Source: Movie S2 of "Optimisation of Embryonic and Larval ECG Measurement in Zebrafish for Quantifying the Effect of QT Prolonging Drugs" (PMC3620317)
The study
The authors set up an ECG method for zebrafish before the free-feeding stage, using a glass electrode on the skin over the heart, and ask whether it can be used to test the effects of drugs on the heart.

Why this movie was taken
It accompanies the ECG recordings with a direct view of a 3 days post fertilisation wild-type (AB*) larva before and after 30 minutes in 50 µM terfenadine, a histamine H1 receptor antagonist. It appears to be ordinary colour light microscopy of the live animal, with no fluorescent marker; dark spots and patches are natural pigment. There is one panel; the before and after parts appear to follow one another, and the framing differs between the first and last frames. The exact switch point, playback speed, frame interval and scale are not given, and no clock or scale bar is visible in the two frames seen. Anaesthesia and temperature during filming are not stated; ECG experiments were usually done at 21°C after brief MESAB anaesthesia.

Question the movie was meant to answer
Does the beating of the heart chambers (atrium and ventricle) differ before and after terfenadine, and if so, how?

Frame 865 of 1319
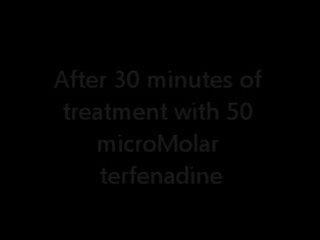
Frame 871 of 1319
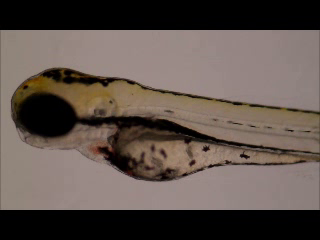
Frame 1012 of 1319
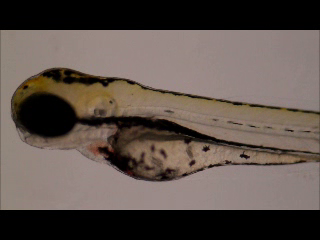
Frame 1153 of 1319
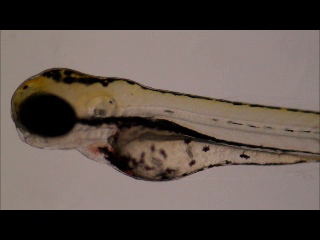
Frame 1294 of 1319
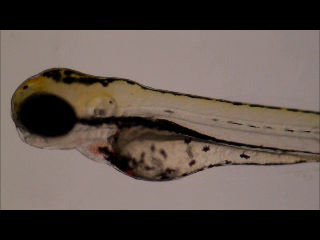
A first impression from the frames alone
Atrial intervals alternate, and only the short ones vary. Seen: from the atrial contraction times in the notes, the interval after a blocked beat is nearly fixed (36, 36, 36, 35, 36, 34, 35 frames). The interval after a conducted beat is shorter and more variable (21, 27, 27, 25, 30, 26, 25). Independent errors in picking beat times should spread into both interval types about equally, so the asymmetry is probably biological. Inference: the blocked beat seems to restart a steady pacemaker clock of about 35 frames, while something linked to the preceding ventricular beat brings the next atrial beat forward by a variable amount. The simple ventriculophasic reading in the notes says why intervals alternate, but does not by itself predict a fixed long interval. Cause unknown; n is 7 of each in one larva.

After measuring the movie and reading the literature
Drug-blocked fish hearts beat in long-short pairs
In three zebrafish larvae, one per heart-blocking drug, the atrium beat in long-short pairs; in the terfenadine larva only, the short gaps also varied more than the long ones, and that difference rests on two gaps.

The claim that only the short gaps vary did not repeat: 1 of 3 block records shows it. Haloperidol goes the other way (SD 1.0 short, 2.5 long), and pimozide shows no difference (1.17 and 0.87). The tests that would name the cause, atrial voltage recording and uncoupled contraction, cannot be run on these movies.

What is seen in the terfenadine movie is sound. One image component of the chamber beside the yolk pigment gives 15 sharp contractions, with the same shape in space for both alternate classes. Gaps after blocked beats are 34.96±0.52 frames, after conducted beats 26.27±2.60. The first reader's numbers hold to within two frames. Four timing methods agree, and independent picking error would give this variance ratio with probability 0.0002. But the extra spread comes from two of seven gaps, and without both it is not significant.

The alternation is the firmer result. Every long gap exceeds every short gap in 3 of 3 block records (7 of 7, 4 of 4 and 7 of 7 long gaps), one larva and one drug each, and the rhythm before each drug is regular. My first ventricular trace was circular, and total image change failed to separate the classes. A leave-one-out test then sorted 13 of 13, 9 of 9 and 15 of 15 beats. So the heart differs after alternate beats; calling this a conducted ventricular beat is an inference.

Why the second beat comes early is untested. Ventriculophasic advance (43%) fits a short gap holding the ventricular event, and zebrafish pacemaker rate responds to stretch. Blocked premature atrial beats in bigeminy (40%) fit equally: a neonatal case used this very P-P ordering to reject 2:1 block, and premature atrial beats reset the sinus node, so the pattern the first reader called unexplained has a clinical counterpart. An echo from the AV canal (10%) is opposed by the same contraction order in the upper atrium (r 0.87 and 0.68), yet the whole map is ambiguous (0.35 and 0.57) and the haloperidol gradient is weaker in blocked beats. Short gaps tend to be followed by slightly shorter long gaps when they are long (r -0.73, -0.44, -0.71), against a perfect reset, with few beats.

The paper reports 2:1 block with these movies and terfenadine ectopy; no atrial intervals appear in the passages, figures and tables I viewed. What remains is a caution: these three records do not have the even atrial rhythm of simple 2:1 block.

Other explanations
Causes of the alternation (with the two above, sum 100%):
1. Retrograde echo from the ventricle or AV canal, about 10%. For: the early beat follows each presumed ventricular event; whole-map timing correlation is only 0.35 (S3) and 0.57 (S4), and the S3 whole-map gradient nearly vanishes in blocked beats (-0.003 vs -0.181). Against: order preserved in the upper arc; ventricle overlap probably spoils the lower pixels (inference). Not testable in the main movie at 100 ms.
2. Alternating sinus exit delay independent of the ventricle, about 5%. No test available.
3. Artefact, or the second event is the ventricle, about 2%. Against: near-identical spatial pattern, four timing methods, full-rate repeats.
Separate question, why the short gaps vary more in S2:
4. Chance from two odd gaps in a short record, about 55%. For: loss of significance without them, 0 of 2 repeats. Against: F p=0.001.
5. Real feature of this larva or drug, about 42%; a general rule is included in this at about 12%.
6. Picking error, about 3%. Against: simulation p=0.0002.

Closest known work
Nearest, opened: PMC11322077, human neonate: conducted-to-blocked P-P shorter than blocked-to-conducted, diagnosed as blocked atrial bigeminy and not 2:1 block. Same ordering; differs in species, cause and electrical timing. Left as new: the same ordering in atrial contraction in three drug-treated zebrafish larvae.
PMC7894151 (opened): premature atrial beats reset the sinus node in human fetuses; no alternation or drug.
PMC8919049 (passages opened): zebrafish sinoatrial preload raises and steadies rate; says ventricular contraction stretches the node; no AV block.
Not opened, listing only: PMC3403126, PMC10874987, PMC5815663.
Ventriculophasic sinus arrhythmia is established knowledge; searches found no open paper describing it directly. No zebrafish report of alternating atrial gaps found in the searches made, which cover open titles and abstracts only.

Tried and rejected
Raw, half-rise, centroid, decay and template timing, with and without frame-rate correction: asymmetry kept. Separate templates for the two classes shift mean gaps by about 1 frame, against an alternation of 8.7. Picking-error simulation: rejected as cause. Total image change after each class: did not separate conducted from blocked, replaced by leave-one-out test, whose detrending used all beats. Retrograde activation: whole map ambiguous, upper arc against. Short gap against next long gap: r -0.73, -0.44, -0.71 with n 6, 4, 7, hinting at slight compensation, which goes against a perfect reset. Main movie at full frame rate: refused.

